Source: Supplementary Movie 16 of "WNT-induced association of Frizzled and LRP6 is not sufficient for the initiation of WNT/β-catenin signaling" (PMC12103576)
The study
The authors examine how the WNT receptor Frizzled 5 (FZD5) and co-receptor LRP6 behave at the cell surface after adding WNT proteins, and how this relates to WNT/β-catenin signalling. They use energy-transfer assays, signalling readouts and single-molecule tracking in living cells.

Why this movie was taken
It belongs to experiments with LRP6-5A, a mutant lacking the C-terminal phosphorylation sites. CHO-K1 cells carry SNAP-FZD5 (SiR-647 dye) and Halo-LRP6-5A (R110 dye), imaged by TIRF microscopy at 37 °C early after 100 nM WNT-3A (within 10 min; the paper gives 2-10 min). This single panel shows computer-drawn tracks derived from Supplementary Movie 15, not raw fluorescence: magenta, FZD5; green, LRP6-5A; blue, co-locomotion of the two. Raw sequences were 400 frames at one image per 33 ms; playback is stated as real time, but this file has 100 frames, so its frame interval is uncertain. No clock or scale bar is visible in the supplied frames.

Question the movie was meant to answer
How do individual FZD5 and LRP6-5A molecules move at the membrane early after WNT-3A, and do any move together?

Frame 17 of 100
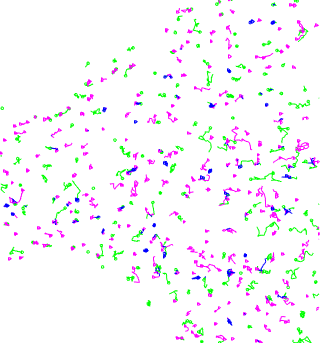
Single FZD5 and LRP6-5A molecules are diffusing in the adherent membrane of CHO-K1 cells, minutes after WNT-3A was added. From other work, WNT bridges the two receptors, holding Frizzled's extracellular cysteine-rich domain through its lipid and binding LRP6's propeller domains. Inside the cell, Frizzled recruits Dishevelled, and phosphorylated motifs in the LRP6 tail capture Axin and inhibit GSK3, so β-catenin accumulates. LRP6-5A lacks those phosphorylation sites, so the experiment asks whether it can still meet and travel with FZD5 when that step is blocked.

At this moment both receptors are spread across the cell footprint, with no large shared cluster, and most molecules move separately. Some have wandered along extended, crooked paths, while others stay in tight knots, probably held by cortical actin, scaffolds or endocytic structures, although a short track may simply be newly begun. A minority co-locomote. Many shared tracks are compact, as if slowed, but a few record longer travel, which may already be over because a molecule's shared steps stay drawn until its track ends. Several shared segments join onto single-receptor paths, consistent with partners meeting or parting. The mutant therefore appears able to accompany FZD5, but this frame alone cannot show that WNT-3A causes the pairing, and some brief overlaps may be chance proximity below optical resolution. Receptor names here follow the track key; the matching fluorescence movie carries the two names the other way round, so which receptor is which remains uncertain.

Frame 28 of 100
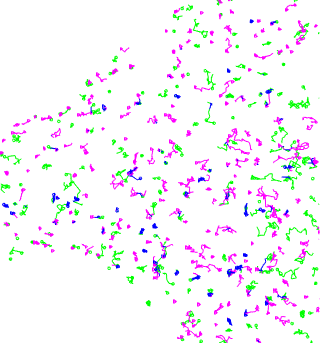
FZD5 and LRP6-5A are forming and losing partnerships while most molecules keep diffusing alone. In the right interior, a compact LRP6-5A track becomes a shared one, and the new shared path then makes an elongated excursion and partly retraces it. Following the same path over successive positions makes random crossing less likely, although co-confinement remains possible. Elsewhere a pair stays knotted in one place throughout, probably tethered or corralled by cortical actin or an endocytic structure, while another compact pair develops beside it.

In the upper interior one pair visibly comes apart: LRP6-5A moves steadily away from a short shared stretch, while FZD5 stays tracked at the parting point for about four more frames. Loss of the FZD5 dye therefore cannot explain the start of this separation; reversible binding or the end of a chance overlap can. Long shared strokes that stay unchanged for the whole interval record past travel rather than pairs still together. Continued pairing suggests the C-terminal phosphorylation sites are not strictly required for association, but this movie alone cannot show whether the mutant's pairs are rarer or shorter-lived.

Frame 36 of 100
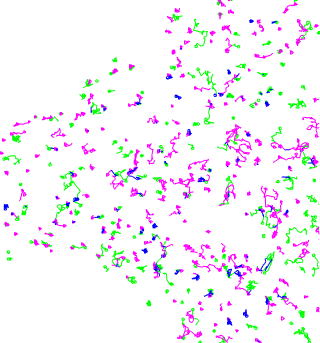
FZD5 and LRP6-5A keep exchanging partners, and their partnerships last for quite different times. Near the lower interior, beside an older shared stroke that no longer changes, an FZD5 that had looped down alone meets an LRP6-5A. From about frame 30 to 35 the two build a second shared run almost parallel to the first. The FZD5 track then ends and LRP6-5A continues alone, so dye bleaching, internalisation or lost tracking could have closed this encounter as well as release. Two separate encounters along the same direction hint at a membrane corridor, perhaps bounded by cortical actin, that funnels receptors together.

Above it, an LRP6-5A path gains a compact shared stretch that does not keep growing, while single-receptor paths extend beside it, consistent with brief engagement and release. Another pair nearby stays confined in an elongated patch for several frames and then vanishes. Because finished tracks are erased here, that could mean separation, dye bleaching or internalisation. Shared tracks remain a minority, so the mutant still engages FZD5, with no visible build-up into large assemblies.

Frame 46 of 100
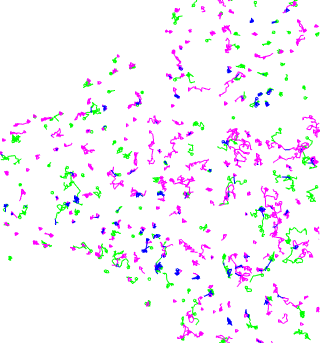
FZD5 and LRP6-5A partnerships keep turning over, and one complete encounter now runs from meeting to parting. Near the centre right, FZD5 and LRP6-5A that had been neighbours become shared at about frame 40 for two displayed frames. LRP6-5A then sets off sideways alone while FZD5 stays near the meeting point. Both remain tracked afterwards, so neither bleaching nor internalisation ended the contact; reversible binding or a chance overlap did.

Left of the lower interior, a shared path reaches from a confined pair to an FZD5 lying beside it, either a short excursion or LRP6-5A sampling a second partner. By the end an LRP6-5A leaves this pair and is tracked alone. In the right interior, another shared track grows into a dense knot, suggesting that the pair is held in place, perhaps by a scaffold or clathrin structure. Above centre right, an LRP6-5A track becomes a compact shared one beside three other pairs. They stay separate for most of the interval, so this is a neighbourhood of small complexes, not one large assembly.

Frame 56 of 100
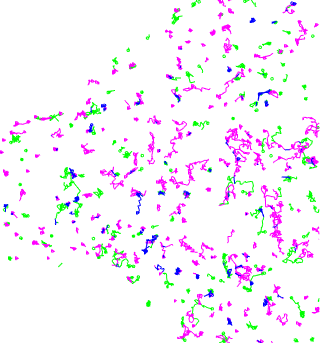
An FZD5 leaves a confined partnership while its LRP6-5A stays behind. Left of centre, a path still scored as shared runs out of a compact patch for about nine displayed frames. The matching fluorescence shows only one receptor's signal at the moving end, while the other receptor's signal stays in the patch. The traveller moves about 1 µm, so the tracker goes on calling the two shared after they have come apart. One partner's escape shows that neither confinement nor pairing is fixed, and it warns that a long shared stroke is not by itself proof of a travelling complex.

In the lower interior, the LRP6-5A that had left its pair reaches a neighbouring shared track by about frame 49, and a shared path then bridges the two. Partner exchange fits, although crossing paths could look the same; no cluster builds up. Just below, a dense shared knot lasts most of the interval and then largely disappears, leaving a thin loop from which FZD5 continues alone, so the two receptors were not removed together. In the upper right group, pairs that had been separate become linked by shared steps, as if an LRP6-5A passed between neighbouring FZD5 molecules or the tracker joined them wrongly.

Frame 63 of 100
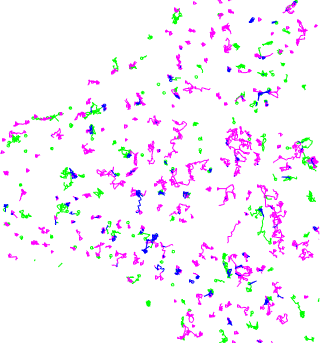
FZD5 and LRP6-5A are binding and releasing one another quickly, and another encounter is visible from start to finish. Near the middle of the footprint, LRP6-5A appears alone beside the end of a long FZD5 path, co-locomotes with a partner for about three displayed frames, then continues as LRP6-5A alone. Both receptors stay tracked afterwards, so loss of either dye does not explain the end; release, or chance proximity between neighbours, does.

Two other LRP6-5A molecules gain shared segments beside existing FZD5 tracks, one in the upper right and one left of centre. These look like separately diffusing receptors meeting at the surface, which does not need the missing phosphorylation sites.

The FZD5 that left its patch has stopped advancing and is now scored as alone at the far end of its path. LRP6-5A in the patch is scored alone at the same moment, then shared again within a few frames as FZD5 signal returns there, so another FZD5 has probably taken the vacated place. The dense lower-interior pair persists, and an LRP6-5A path now reaches it from a neighbouring pair, perhaps exchanging partners. Shared tracks remain a minority.

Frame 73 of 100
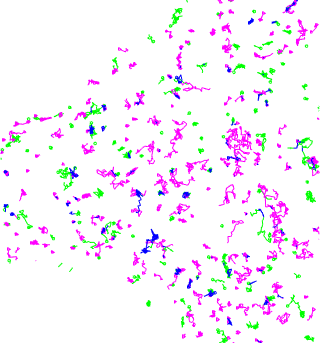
FZD5 and LRP6-5A are still meeting and parting within a few displayed frames, and the receptors keep their mobility afterwards. Near the right edge, an LRP6-5A waiting beside a looping FZD5 track becomes shared at about frame 65. The shared path moves away toward another LRP6-5A loop and stays compact there for several frames, and by the end FZD5 is tracked alone beside LRP6-5A. FZD5 is still visible after the contact, so separation fits better than loss of its dye. Near the middle, the LRP6-5A that had parted from FZD5 shares with it again, so one neighbourhood allows repeated binding.

In the centre-right area crowded with FZD5 paths, a compact shared track already present extends sideways. High local FZD5 traffic should raise encounter rates, but also chance overlaps. In the upper interior, another new shared track moves in small loops for several frames, which favours binding if both partners follow it. In the lower interior, the two neighbouring long-lived pairs each make a short excursion, first the upper and then the lower, so neither is rigidly anchored.

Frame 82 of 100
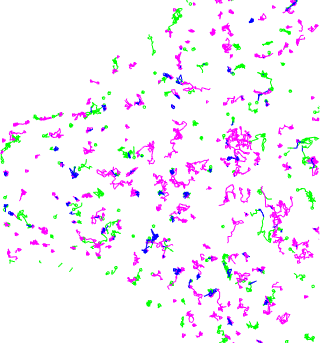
FZD5 and LRP6-5A are still binding and letting go, and the clearest new encounter begins with the co-receptor alone. On the left of the footprint, one LRP6-5A drifts by itself for several displayed frames, then its newest steps become shared with FZD5, as expected when separately diffusing receptors collide and bind. Just below, a new pair stays compact and by the end shows single-receptor positions beside the shared ones, consistent with brief engagement. Beside this pair, a long-lived shared track persists while the large LRP6-5A tangle next to it disappears, so the tangle was probably a separate molecule that bleached or left the membrane.

In the lower interior, the lower of the two neighbouring long-lived pairs comes apart. Its LRP6-5A makes another excursion, is tracked alone for about two frames and then ends, leaving FZD5 in place with its earlier shared steps still drawn. The upper pair continues. Left of centre, the path of the FZD5 that left its patch is erased, and the fluorescence of both receptors in that patch has faded, so the shared ink still drawn there is history.

Partnerships remain a minority, without visible growth into large assemblies.

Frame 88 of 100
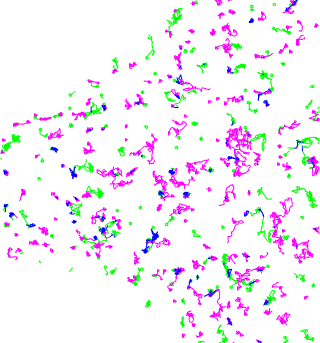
FZD5 and LRP6-5A are still exchanging partners, with engagement now most evident where their paths crowd together. In the lower-left interior, a ring-like patch of overlapping FZD5 and LRP6-5A tracks gains several short shared stretches, and the uppermost shrinks again within a few displayed frames. Shared confinement would encourage both repeated binding and chance overlap. Toward the right, an FZD5 that had been alone becomes part of a compact pair when an LRP6-5A appears beside it.

Above the two neighbouring long-lived shared knots, a compact shared track ends as its FZD5 track is erased, and the same LRP6-5A then drifts away alone. FZD5 bleaching, internalisation or lost tracking fits as well as release. Nearby, the last compact shared ink in the patch that an FZD5 had left is erased. Little fluorescence from either receptor remained there, so this is the end of an old FZD5 track and not a pair leaving together. Of the two knots, the upper one still gains a shared position, while the lower holds FZD5 alone. Brief and longer associations therefore coexist without visible growth into larger assemblies.

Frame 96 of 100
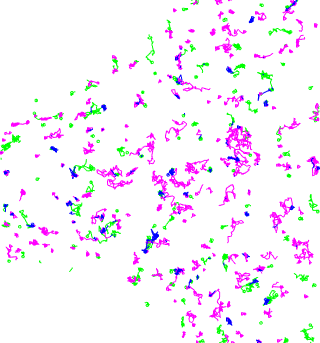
FZD5 and LRP6-5A are still turning over their partnerships, and encounters can start from either receptor. Right of centre, an FZD5 that had travelled a long looping path alone gains a compact shared stretch. At the upper edge of the dense FZD5 area and on an FZD5 path in the upper interior, short shared stretches also appear. Left of the dense area, LRP6-5A jitters in one spot, is part of a pair for about two displayed frames, and then stays put while FZD5 moves off, so this contact ended by separation and not by dye loss.

Several long LRP6-5A tracks bearing shared segments disappear, including the looping one near the right edge, while an FZD5-containing shared track beside that loop remains. Bleaching, internalisation or failed linking could end them. In the upper right, an LRP6-5A that had been alone at the end of an old shared path shares with FZD5 again for about three frames, until that FZD5 track ends. The older path beneath is unbroken, but it records earlier sharing, not a pair still travelling. No large assembly forms.

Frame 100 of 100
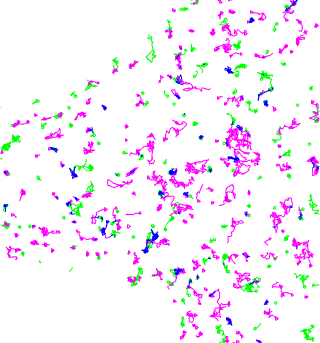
FZD5 and LRP6-5A are still meeting, moving together and separating as the sequence ends. Toward the right edge, an FZD5 and an LRP6-5A that had been neighbours gain a shared stretch, as expected when diffusing receptors collide. In the upper left interior, LRP6-5A beside a small FZD5 pair joins it, then some positions become LRP6-5A alone again within a displayed frame, so contact is weak or near the resolution limit.

In the ring-like patch, a large LRP6-5A track vanishes first, but the compact pair remains and its LRP6-5A then steps out of the knot. This suggests a loosely corralled partnership that does not depend on the lost neighbour. Left of centre, an extended FZD5 track disappears while LRP6-5A remains, which fits FZD5 bleaching or its separate removal better than joint internalisation.

Of the two lower-interior knots, the upper still gains shared positions, while the lower is old shared ink around an FZD5. Overall, LRP6-5A lacks its phosphorylation sites yet still co-locomotes with FZD5 in a minority of tracks, mostly briefly and in a few places for longer; WNT dependence has to be judged against unstimulated cells.

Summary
FZD5 and LRP6-5A diffuse through the adherent membrane of CHO-K1 cells minutes after WNT-3A addition. From other work, WNT bridges the receptors outside the cell, and LRP6 tail phosphorylation helps recruit Axin and inhibit GSK3, stabilising β-catenin (PMC2654145). LRP6-5A lacks the C-terminal phosphorylation sites, so pairing can be watched with that step impaired.

At frame 17, most receptors moved separately, some widely and others in tight knots, while a minority co-locomoted. Through frames 19-63 several contacts ended with both partners still tracked, the clearest near frame 40. From frame 49 an FZD5 left a confined LRP6-5A and moved about 1 µm alone while still scored as shared. Two neighbouring long-lived pairs lay in the lower interior; the lower lost its LRP6-5A near frame 77, while the upper still paired at the end. No large assembly grew. Shared steps stay drawn until the molecule's track ends, so shared ink overstates how long pairs last. Molecules advance one tracked step per displayed frame, so at 33 ms per step the movie spans about 3.3 seconds, the first quarter of a 400-frame sequence.

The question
The movie answers the question partly. Individual FZD5 and LRP6-5A molecules show both wandering and confined movement, and a minority pair: at the first frame, 23 of 157 LRP6-5A and 23 of 214 FZD5 positions were shared. Frames 40-46 best show a brief encounter, two shared frames followed by separate departure; the upper lower-interior pair best shows repeated association. The missing sites are therefore probably not strictly required for pairing, although brief overlaps may be chance. The study's other track movies, one cell each, put this in context. At their first frame, 8 of 225 LRP6-5A positions were shared without WNT, 28 of 154 for normal LRP6 with WNT-3A, and 5 of 213 for LRP6 with the β2 adrenergic receptor. Shared ink later made up about 10% of drawn tracks here, 5-6% without WNT and 17-18% with normal LRP6. This fits WNT-3A promoting pairing with the mutant, perhaps less than with normal LRP6, but single cells cannot establish either, nor show that pairs signal. Many cells and bleaching-corrected lifetimes are needed.

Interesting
In the matching fluorescence movie the two receptor names are the other way round: paths drawn as FZD5 follow the spots labelled LRP6-5A, and vice versa, and the untreated mutant movies disagree in the same way. The disagreement is certain, which label is right is not. Shared tracks are unaffected, but statements about which receptor leaves or stays depend on it. The original dye channels would settle it.

Paths drawn as FZD5 fill a rounded area right of centre by frame 46 and still do at frame 100, while the other receptor's paths lie mostly around it. This could be a receptor-retaining membrane domain; confidence is low to moderate because long-lived tracks accumulate ink. Position-resolved diffusion maps with actin and clathrin markers, before and after actin disruption, would test it.

Some compact shared tracks occupy nearly the same spots in frames 17-100, but not all are lasting pairs. Near the lower margin, one receptor's signal stays bright throughout while its partner's is mostly at background by about frame 60; in the upper interior, one spot keeps both signals almost to the end. Tethered complexes, or dye stuck to the glass, remain possible. Raw bleaching steps, tag-free cells and clathrin imaging would separate these.

Along the upper-left cell edge, FZD5 and LRP6-5A paths run nearly parallel by frame 63 without much scored sharing. The edge may guide both receptors without binding them. Confidence is moderate; membrane and actin labels, plus time-shuffled tracks, would test guidance and chance overlap.

